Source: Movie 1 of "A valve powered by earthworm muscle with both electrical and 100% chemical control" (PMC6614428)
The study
The authors take fresh muscle tissue from the earthworm Lumbricus terrestris and test whether it can serve as an actuator in a microfluidic chip, using electrical or chemical stimulation. The worm is anaesthetised on ice, a ring is cut from the body, and the ring is opened along the back side to give a flat sheet.

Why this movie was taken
It is part of the basic tests of how the muscle sheet responds to a chemical stimulus, before any chip is used. One sheet (about 1 cm x 3 cm) is fixed by pins at its four corners (magenta round heads); the middle part is free to move. No string or force sensor is attached. Acetylcholine, a neurotransmitter, is applied at 100 mM in phosphate buffered saline. It is a single colour view with no fluorescent marker, clock or scale bar. The related measurements cover 2 min from application; the exact timing of this file and the moment of application within it are not stated.

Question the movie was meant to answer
Does the shape or size of the sheet change after acetylcholine is applied, and if so, where and with what time course?

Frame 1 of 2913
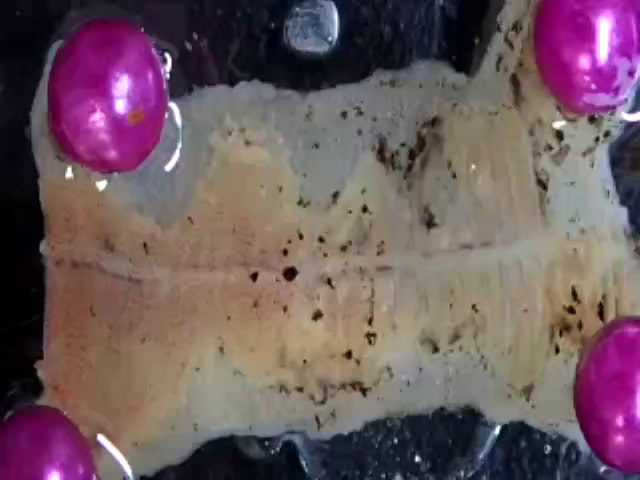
This is a living piece of earthworm body wall, opened along the back, so the pale seam through its middle is probably the ventral midline with the nerve cord, perhaps with remnants of its blood vessel. The fine ribs crossing that seam fit the repeated segments, with their septal attachments and circular muscle. In the intact worm, outer circular muscle narrows and lengthens the body, while the thicker inner longitudinal muscle shortens it, each working against fluid-filled segments. Opening the ring removes that hydrostatic skeleton, so force now pulls directly on the sheet and its pins.

In earthworms, motor neurons excite body-wall muscle with acetylcholine, whose receptors depolarise the fibres and raise calcium. Bathing the sheet in it bypasses nerve firing and could activate both layers at once. Longitudinal shortening would draw segments together along the seam; circular shortening would draw the free side margins toward it.

For now the sheet lies broad and largely flat, with ribs spaced out and margins bowing gently inward between the pins, which fits passive stretch and gives no clear sign of strong contraction. Dark specks, probably gut contents or chloragogen tissue, provide natural landmarks for local strain. One frame cannot exclude resting tone or show whether acetylcholine has already arrived.

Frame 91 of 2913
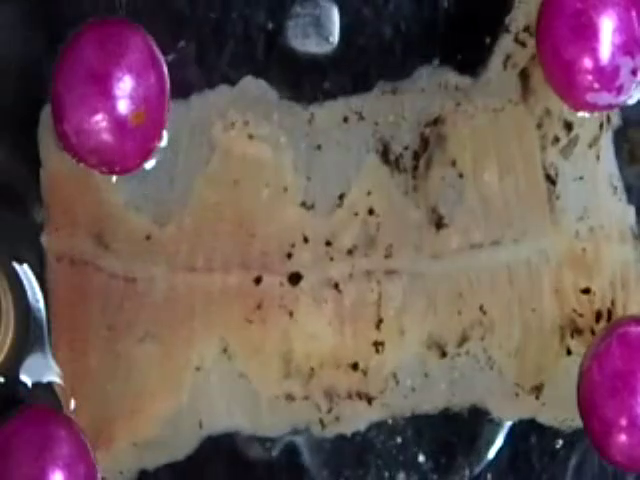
For about the first four-fifths of this interval the muscle sheet holds a steady resting length: its margins, segmental ribs and specks stay put, with no visible spontaneous contraction. Liquid then sweeps over the tissue, disturbing the surface mainly over the left half, and this is probably the acetylcholine being applied, although the frames cannot identify the solution.

Soon after, the upper free margin becomes more scalloped, with a dip next to a raised lobe, and at mid-sheet it has already drawn in by about 3% of the sheet's width. Local circular-fibre shortening could begin this way, but floating or bending of the thin edge under the new liquid would look similar. Midline specks keep or slightly widen their spacing and the seam stays straight, so there is no sign yet of longitudinal shortening.

Drug must still diffuse through the lining and into the muscle before many fibres depolarise, so a lag would not be surprising. The fine reddish stippling, probably body-wall capillaries, fades as the wet surface blurs, which is not evidence of blood loss.

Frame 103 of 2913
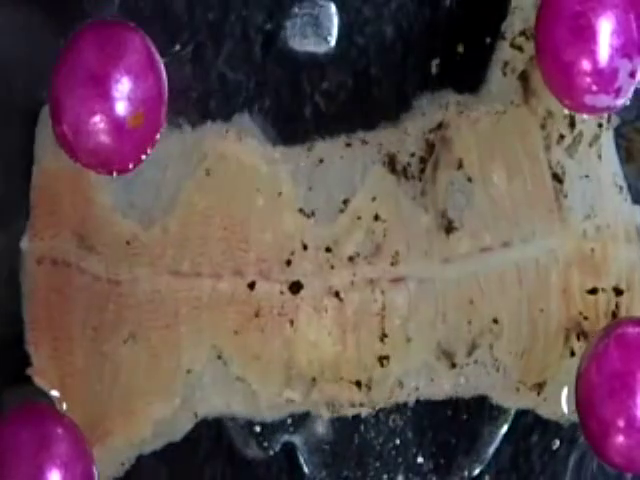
The sheet now shows its first clear response: its outline narrows across the body axis while the middle lengthens along it, roughly as expected if outer circular muscle shortens. Both free margins draw toward the ventral seam, taking roughly a fifth off mid-sheet width, while the left end bulges outward and specks to either side of the centre spread apart along the seam, with the pins nearly still. The margins move fastest at the start and then slow smoothly, without a clear stop.

The narrowing is confined to the rims. Specks above the seam keep their distance from it and those below move slightly away, so the inner tissue is a few percent wider than before, whereas the pale outer strips shrink and marginal specks end up almost at the edge. The rims are therefore probably curling under, and the outline says little about how far the circular fibres have shortened. Contraction of the outer layer beneath a less active inner face would curl the sheet this way; earlier drug access at thin margins, or flow, could contribute.

Longitudinal muscle shows no net shortening yet. The reddish stippling is sharp again, supporting optical blur earlier.

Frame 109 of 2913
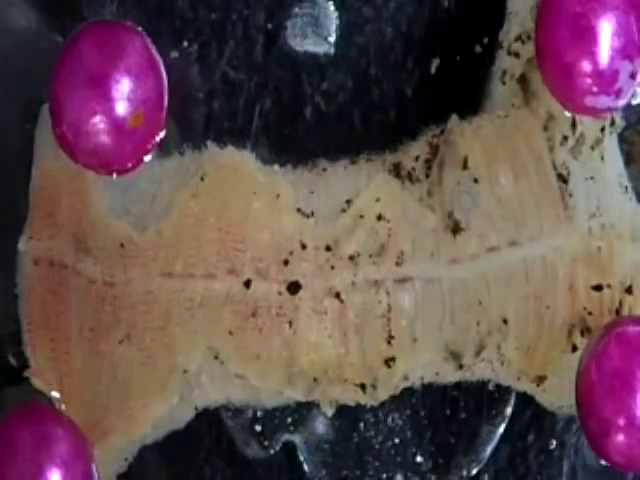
The outline keeps narrowing, with the margins still slowing smoothly. Mid-sheet width falls by roughly another tenth, and the middle of the tissue lengthens slightly as landmarks on either side of the centre spread apart along the seam, while segments nearest the right pins are compressed by a few percent.

The response stays concentrated at the rim. Upper specks near the edge move toward the seam, but the edge moves much farther, while specks nearer the midline keep their distance and those in the lower half lie slightly farther out than before the response. Inner tissue is thus not narrowing at all. The rim seems to roll under, which would fit outer circular muscle shortening beneath a less active inner surface if the lining faces us: the sheet would arch, stretching its inner face. Uneven drug access remains possible.

Longitudinal muscle still shows no net shortening; if acetylcholine has activated it, the pull of the circular layer is outweighing it. The compressed segments near the pins are probably pushed by the lengthening middle.

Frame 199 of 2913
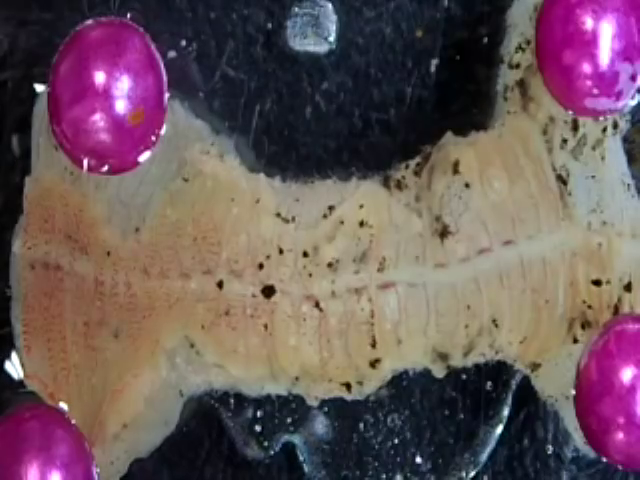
The response is now dividing along the body axis, with the first local sign of longitudinal muscle shortening. Landmarks between the left end and mid-sheet close up by about a tenth, while those from mid-sheet to the right pins spread by a little less. The midline specks drift steadily toward the left end, slightly faster later on. Longitudinal fibres on the left are probably pulling the right-hand segments out, where the ribs look more widely spaced. Alternatively, circular contraction could be lengthening the right side and pushing the left together, though no obvious buckle appears there.

The outline loses roughly another tenth of mid-sheet width. Inner specks now begin to approach the seam too, but the tissue between them narrows by only about 4–5%, so most of the loss is still curl. The upper mid-margin moves mostly in the first third, then holds, suggesting sustained tension rather than a twitch.

Beside the upper left pin, the pale rim later spreads outward while a nearby speck keeps its distance from the seam. The rim is probably unrolling under changed tension, not relaxing as muscle, so some earlier narrowing there was indeed curl.

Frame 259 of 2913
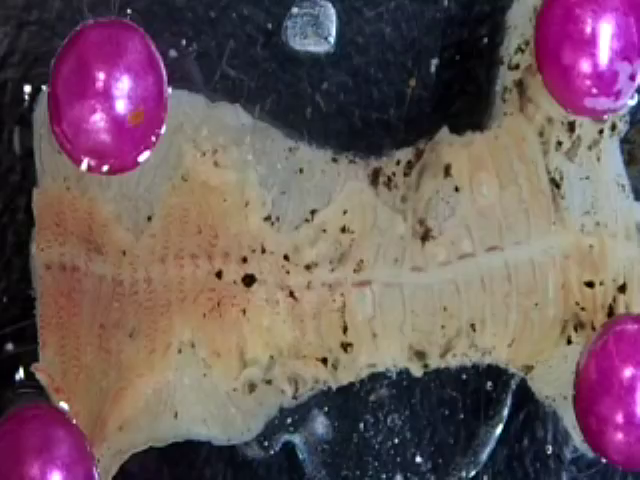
Longitudinal muscle now clearly drives the left half. The free left end, bowed outward until now, pulls in and flattens, mainly in the second half of the interval, while the largest midline speck keeps moving toward it. Tissue between them shortens by about 15%. The contraction is moving along the body: segments next to the left end stop shortening about midway and begin to re-lengthen, while two neighbouring midline specks beside mid-sheet close by more than a third. A smaller speck reverses direction as segments converge on this local zone, which weakens the alternative that right-side lengthening merely pushed them together. Right-hand segments stretch by nearly another tenth, probably pulled passively.

Inner circular shortening is now substantial for the first time: across mid-sheet, tissue between specks above and below the seam narrows by nearly a fifth, mostly in the second half. Both layers are therefore probably shortening together. Yet pale rims fan outward on both sides of the contracting region, so they are probably unrolling, and the earlier outline overstated circular shortening. Longitudinal contraction may be flattening the curl; why it began on the left, through uneven drug access or regional sensitivity, remains unclear.

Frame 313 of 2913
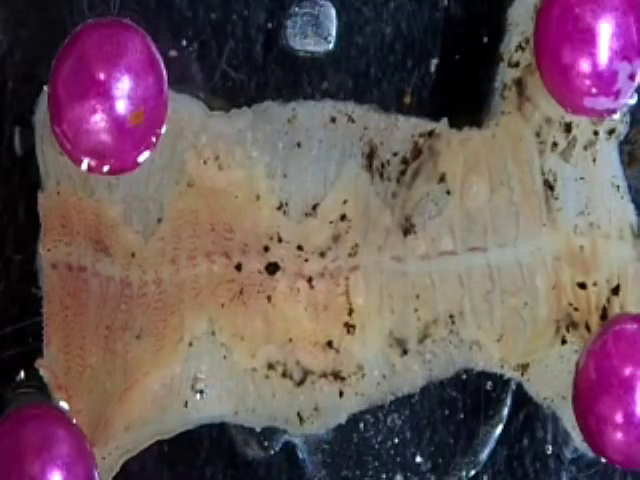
Longitudinal contraction now shifts into mid-sheet. The largest midline speck, which had been moving toward the left end, reverses, while seam landmarks to its right move toward it. Tissue between that speck and the reddish seam streak to its right shortens by roughly a quarter, bottoming out just before the end, when the next segments to the right have begun to shorten. Segments on both sides give way: the left region re-lengthens by nearly a tenth although its end is drawn in a little further, and tissue nearest the right pins stretches by about as much. The left fibres are probably being pulled out or partly relaxing, and later recruitment of central fibres fits uneven drug access, though a conducted wave would look alike.

The outline of the middle widens by about 40%, fastest midway through the interval. This is not inner muscle giving way: tissue between inner specks on either side of the seam stays as narrow as before, within a few percent, even as it shortens lengthwise. The rims are unrolling, and specks spreading within the upper pale strip suggest that this strip is also flattening from a tilt or stretching. Circular fibres inside therefore seem to hold their shortening.

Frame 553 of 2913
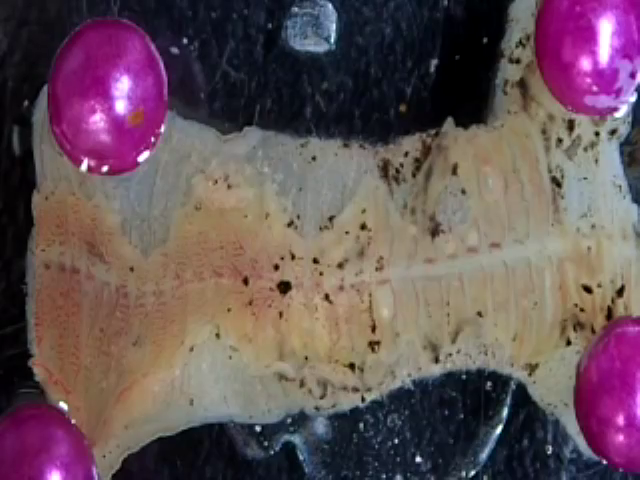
Longitudinal shortening completes its passage along the sheet early on. Within about the first sixth of the interval the segments right of mid-sheet, stretched just before, shorten by roughly a tenth while the right pins hold still. Behind them, the recently contracted centre re-lengthens by about a sixth, and the left end gradually bows outward again. The large midline speck drifts rightward early, then stops. Left and central fibres are probably relaxing or being stretched by active neighbours; recoil of the previously stretched right side could contribute. Each region is stretched and then shortens in strict left-to-right order, which fits delayed drug access, but a surviving nerve cord could also coordinate it, as in peristalsis.

Both right-hand margins first bulge as the wave arrives, then draw in quickly and keep creeping inward, leaving mid-sheet about 15–20% narrower in outline. Inner tissue does the opposite: it narrows by about a tenth with the wave, then broadens by about a fifth as the margins close in and the lower strip wrinkles. The margins are therefore probably curling again while inner circular fibres relax or are stretched.

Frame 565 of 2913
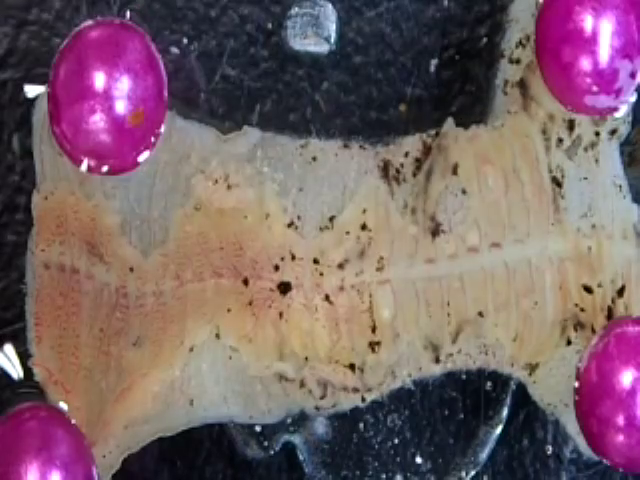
The muscle sheet holds its shape over this very short interval. The large midline speck, the seam streaks crowded right of mid-sheet, the curled lower rim and the free left end all stay in place, so no layer visibly shortens, relaxes or passes its contraction to neighbouring segments. The slow inward creep of the right-hand margins is not detectable here, although 12 frames may be too few to reveal it.

This stillness fits a balance in which the right-hand longitudinal fibres keep their tension against the pins and the stretched left side. It is not proof of active force, because tissue that has stopped contracting could also stay put until something pulls it back out. The slightly paler look of the sheet comes with a change in lighting and glare across the dish, so it says nothing about blood content or muscle state.

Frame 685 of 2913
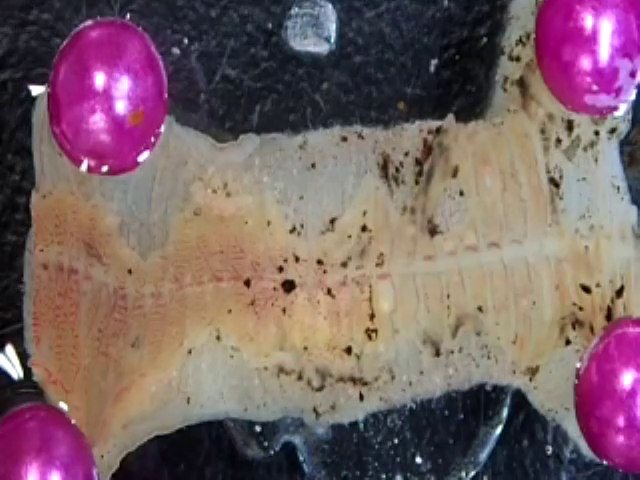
The sheet first holds its shape, extending the quiet phase, then both curled margins open outward together in about the last quarter of the interval. Just right of mid-sheet, tissue becomes roughly 10–15% broader in outline while the lower wrinkles smooth out and new rim specks come into view. This quick reversal supports the earlier idea that much of the preceding narrowing was curling.

Circular muscle has probably not relaxed; inside the rims it seems to be shortening. As the edges move out, inner specks above and below the seam both end about a tenth or slightly more closer to it. In the dish the lower ones move most, because the seam itself rises toward the upper ones. A two-sided approach favours real circular shortening, though a tilted fold lying flat could carry some specks inward.

The large midline speck and the seam streaks to its right close by only about 4%, while tissue just left of the speck re-lengthens by several percent, so longitudinal shortening is slight. Renewed longitudinal tension could still be unrolling the rim, but loss of circular tone at the very edge would look similar.

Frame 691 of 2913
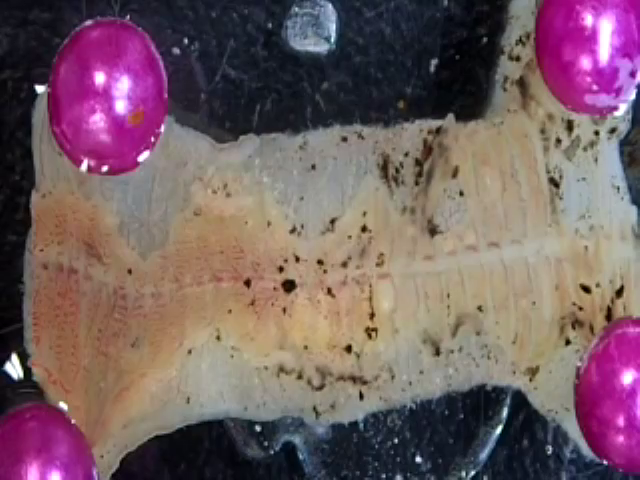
The muscle sheet looks still over these six frames, but only its edges have settled. Both rims stay unrolled without springing back, and the large midline speck, the crowded seam streaks to its right and the free left end stay put, so longitudinal muscle neither shortens nor relaxes measurably. Inner specks on either side of the seam keep creeping toward it, taking another 1–2% off the tissue between them, hardly visible by eye in so short a time. The inner circular shortening that accompanied the opening of the rims therefore seems to be continuing, only more slowly.

Forces on the edge are probably near balance for now, although slower opening could be missed here. Stillness of the rims also does not settle whether longitudinal tension or loss of circular tone at the edge opened them.

The left end looks slightly paler with its capillary-like stippling unmoved, which is probably an exposure change rather than a change in blood content.

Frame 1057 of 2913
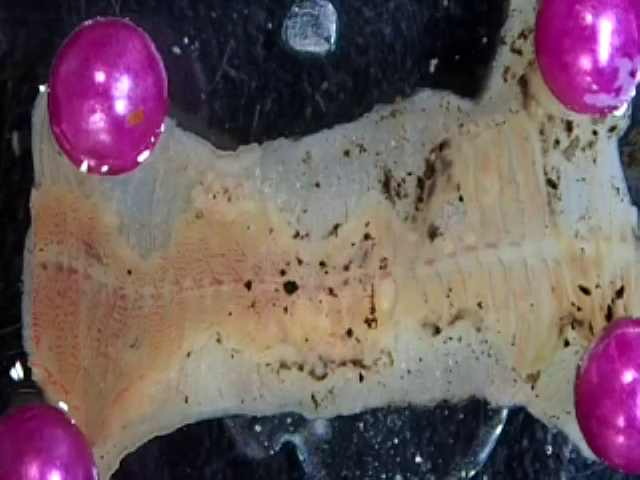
Circular muscle is now shortening the inner part of the sheet from both sides, even as the outline broadens. Just right of mid-sheet, specks above and below the seam move toward it by roughly a fifth of their distance, including some already close to it. Over the same period the upper margin opens outward by up to nearly a tenth of the sheet's width and uncovers new rim specks, and the lower margin opens near its right pin, while beside the upper left pin the margin instead draws in a little. Most of the inner narrowing takes place in the first third and then slows to a halt, which fits sustained circular tension.

Inner shortening thus carries on without a break from the creep of the previous frames. Inward movement on both sides favours real circular shortening, and tilting of a rim fold explains the specks nearest the seam less well. Midline landmarks barely change spacing and the left end stays put, so fresh longitudinal shortening is unlikely to drive this unrolling. The edge itself may be losing circular tone, or being turned outward as the tissue beside it contracts and thickens.

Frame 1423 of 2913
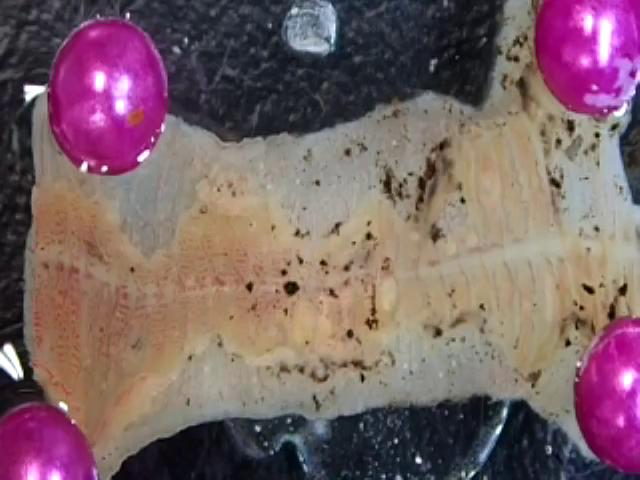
The muscle sheet shows one weak, reversible longitudinal contraction of its left and central segments, but otherwise keeps its shape. Early in the interval the large midline speck drifts toward the left end by about a percent of the sheet's length, and the tissue between them shortens by about 3%. Beside the upper left pin the pale edge opens fairly quickly by about 4% of the sheet's width, and the left tissue broadens by nearly a tenth across the seam. The speck then returns, the left segments regain their length by the end, and the edge closes part of the way. Shortening with broadening, then recovery, fits a brief contraction that relaxes better than slow residual uncurling.

Just right of mid-sheet, specks above and below the seam hardly change their distance from it, so the inner circular shortening there neither progresses nor recoils.

Sustained tone under lingering acetylcholine could hold that part. Receptor desensitisation or fatigue could equally have left slack fibres with nothing to stretch them back, because the opened sheet lacks its hydrostatic skeleton; the left side, however, can clearly still act. The slightly weaker reddish stippling coincides with a brighter background, so it does not show blood loss.

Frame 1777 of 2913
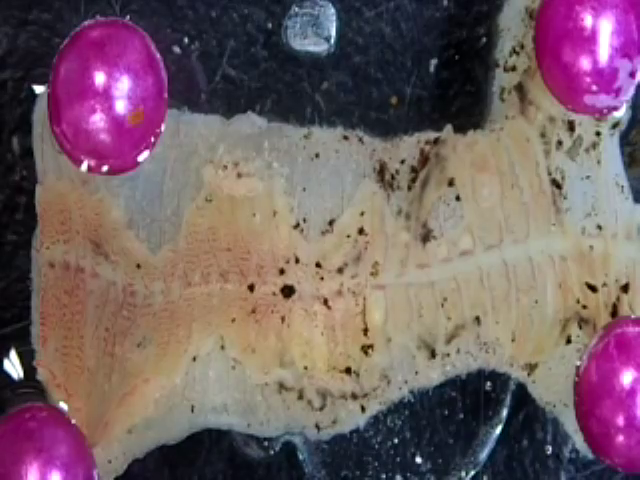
The muscle sheet becomes strongly active again: longitudinal muscle shortens in the left and central segments while those nearer the right pins are pulled longer. Little happens in the first half; then the large midline speck drifts left and the left end retracts. The segments between them shorten by about 4%, chiefly next to the speck, and those just right of the speck by about 8%, while tissue nearest the right pins stretches by roughly as much and its ribs spread.

Inner specks move away from the seam on both sides, those below it near mid-sheet by about half their earlier distance and those above by about a quarter. Circular fibres there are probably relaxing or being stretched as the shortening tissue broadens, though flattening of a tilted fold may add to it. Margins beside the shortening tissue open, whereas those of the stretched right side draw inward without inner specks following, which fits renewed curling.

This is much larger than the weak contraction before it, so complete fatigue or desensitisation is now unlikely. Lingering acetylcholine or surviving nerve activity could restart contraction, though release of stored tension may contribute.

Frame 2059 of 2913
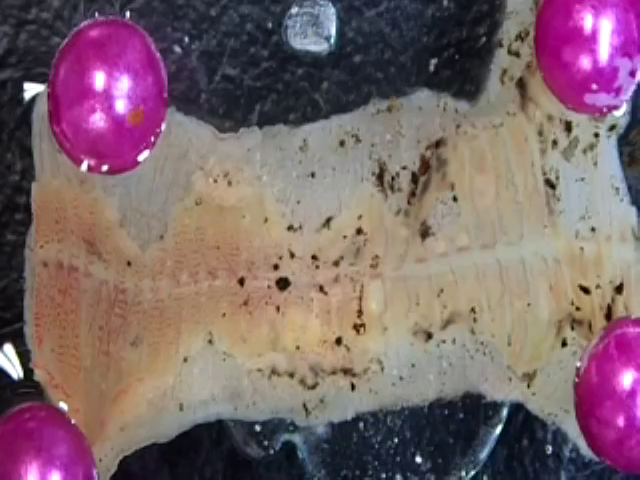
Circular muscle shortens again across the centre, now drawing inner tissue toward the seam from both sides. Specks above the seam end up about 15% closer to it, and those below by 15–25%, undoing much of their earlier outward shift. Upper specks barely move in the dish because the seam itself is pulled toward them. Beside the upper left pin, rim specks and margin move inward together, so circular shortening probably reaches that edge too.

On the right, both margins instead open, mainly midway through the interval, then slow, while hidden rim specks emerge. Inner contraction with edge unrolling repeats the earlier pattern, which supports a mechanical link: thickening tissue may turn the rim outward, although loss of edge tone would look similar.

Longitudinal contraction fades as this happens. Segments just right of the large speck go on shortening by a few percent over the first third, then re-lengthen by about 8%; those just left of it re-lengthen by about a tenth. The left end bows outward slightly and its own segments shorten a little late on. Circular contraction or longitudinal relaxation would produce the re-lengthening. This alternation suggests both layers remain responsive, but not what triggers each switch.

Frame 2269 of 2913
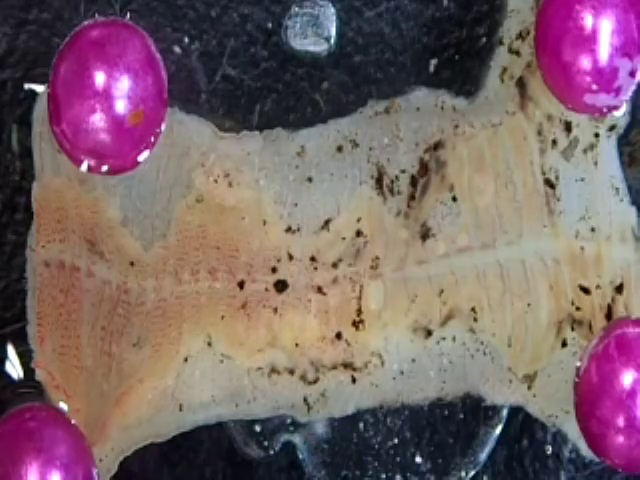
Longitudinal muscle resumes weak shortening in the left segments: the free end retracts slightly while the large midline speck drifts the other way, so tissue between seam landmarks shortens by about 3% and the left region broadens by a similar amount. This is a slow creep rather than a twitch. Segments just right of the speck re-lengthen by a few percent, probably pulled out by their neighbours.

Circular shortening continues mainly below the seam, where several inner specks come up to a tenth closer to it. The central seam bends toward that side, and upper specks follow it and keep their distance, so the upper tissue is carried along rather than shortening itself. The two-sided contraction has therefore become lopsided.

The margins barely move, so curling contributes little here. These smaller, slower changes could reflect waning acetylcholine responsiveness or opposing layers nearly in balance; shape cannot separate them.

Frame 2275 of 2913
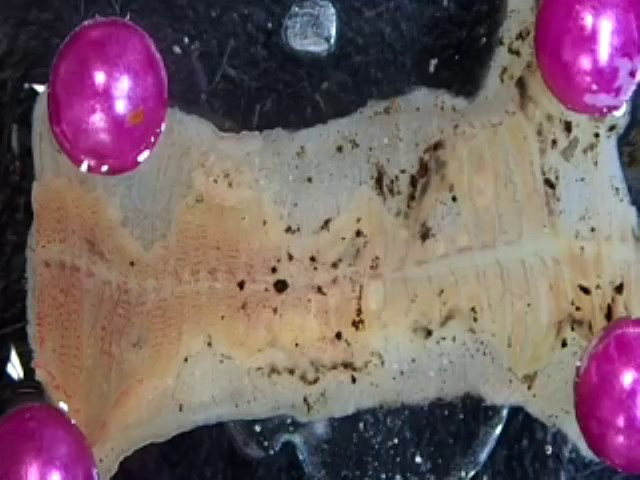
The muscle sheet holds its shape over these six frames, and neither layer visibly shortens or relaxes. The large midline speck, the specks below the seam, the free left end and both margins all keep their places. The seam also keeps its bend toward the lower side, so the lopsided circular pull is neither growing nor recoiling.

This stillness fits the slow creep described in the previous note, because motion of a few percent over some 200 frames would be too small to see here. It also argues against a fast twitch in this brief window. It cannot show whether the fibres are still holding tension under acetylcholine or are slack with nothing to stretch them back. The capillary-like stippling at the left end stays in register and differs only slightly in tone and sharpness, which is probably an imaging effect rather than a change in blood content.

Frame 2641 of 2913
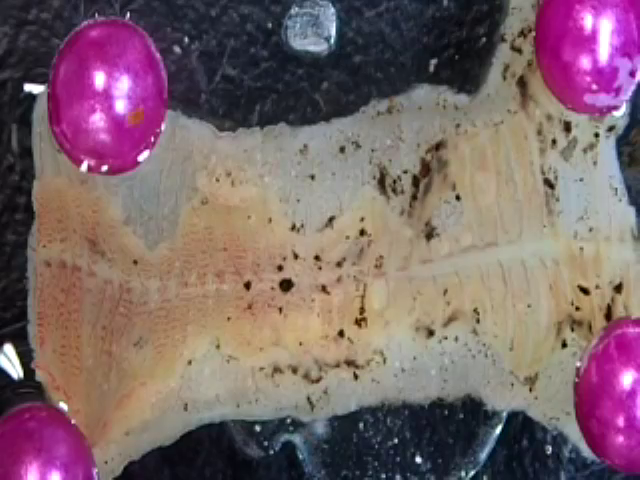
Weak longitudinal shortening passes slowly along the sheet again. Segments next to the left end re-lengthen by about 4% through the interval. Those on both sides of the large midline speck shorten by roughly 2–5% over about the first two-thirds, then begin to re-lengthen. In the last third, tissue nearest the right pins, long stretched, shortens by about 3%. The speck itself reverses and creeps away from the left end, faster late on, as the fibres behind it relax or are drawn out. The left end retracts only slightly. All of this is a creep rather than a twitch.

This repeats the earlier left-to-right shift on a much smaller and slower scale. Drug diffusion alone explains a late repeat poorly; local switching of tone or residual nerve activity fits better, though elastic recoil could produce a shift this small.

The lopsided circular shortening does not progress. Inner specks below the seam stay within about a percent of sheet width, and those above move slightly outward, while the margins nearly hold. The tissue still moves, but weakly, which fits waning responsiveness without proving it.

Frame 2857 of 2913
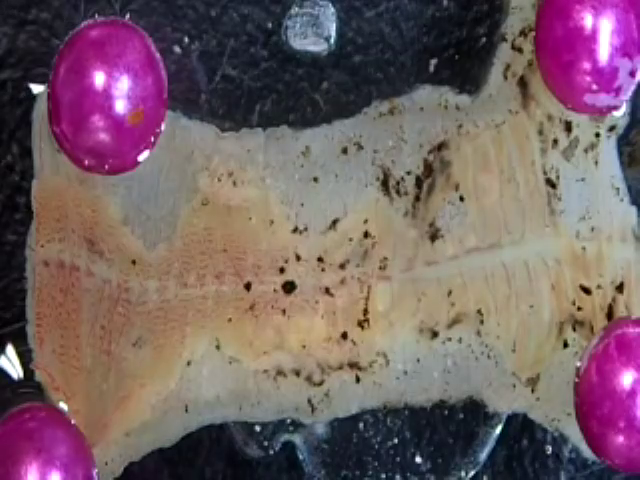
The muscle sheet is close to steady, with only a faint longitudinal creep that now favours the segments nearest the right pins. The large midline speck and landmarks to its right drift together toward the right pins by less than a percent of sheet length, mostly in the first half. Segments beside those pins shorten by 2–3%, while the left region lengthens by about 2% as its free end bows slightly outward, most of it just left of the speck. Tissue just right of the speck no longer shortens but re-lengthens slightly, so its contraction has moved farther along.

The left and central fibres are probably relaxing or yielding to weak tension on the right, although passive recoil could produce so small a shift. The circular layer shows no clear change: inner specks and the seam move together, and both margins nearly hold.

These smaller, slower movements fit waning responsiveness or balanced tone. The sheet has not returned to its original broad, flat shape, but retained shape alone cannot distinguish lasting contraction from slack muscle without a restoring force.

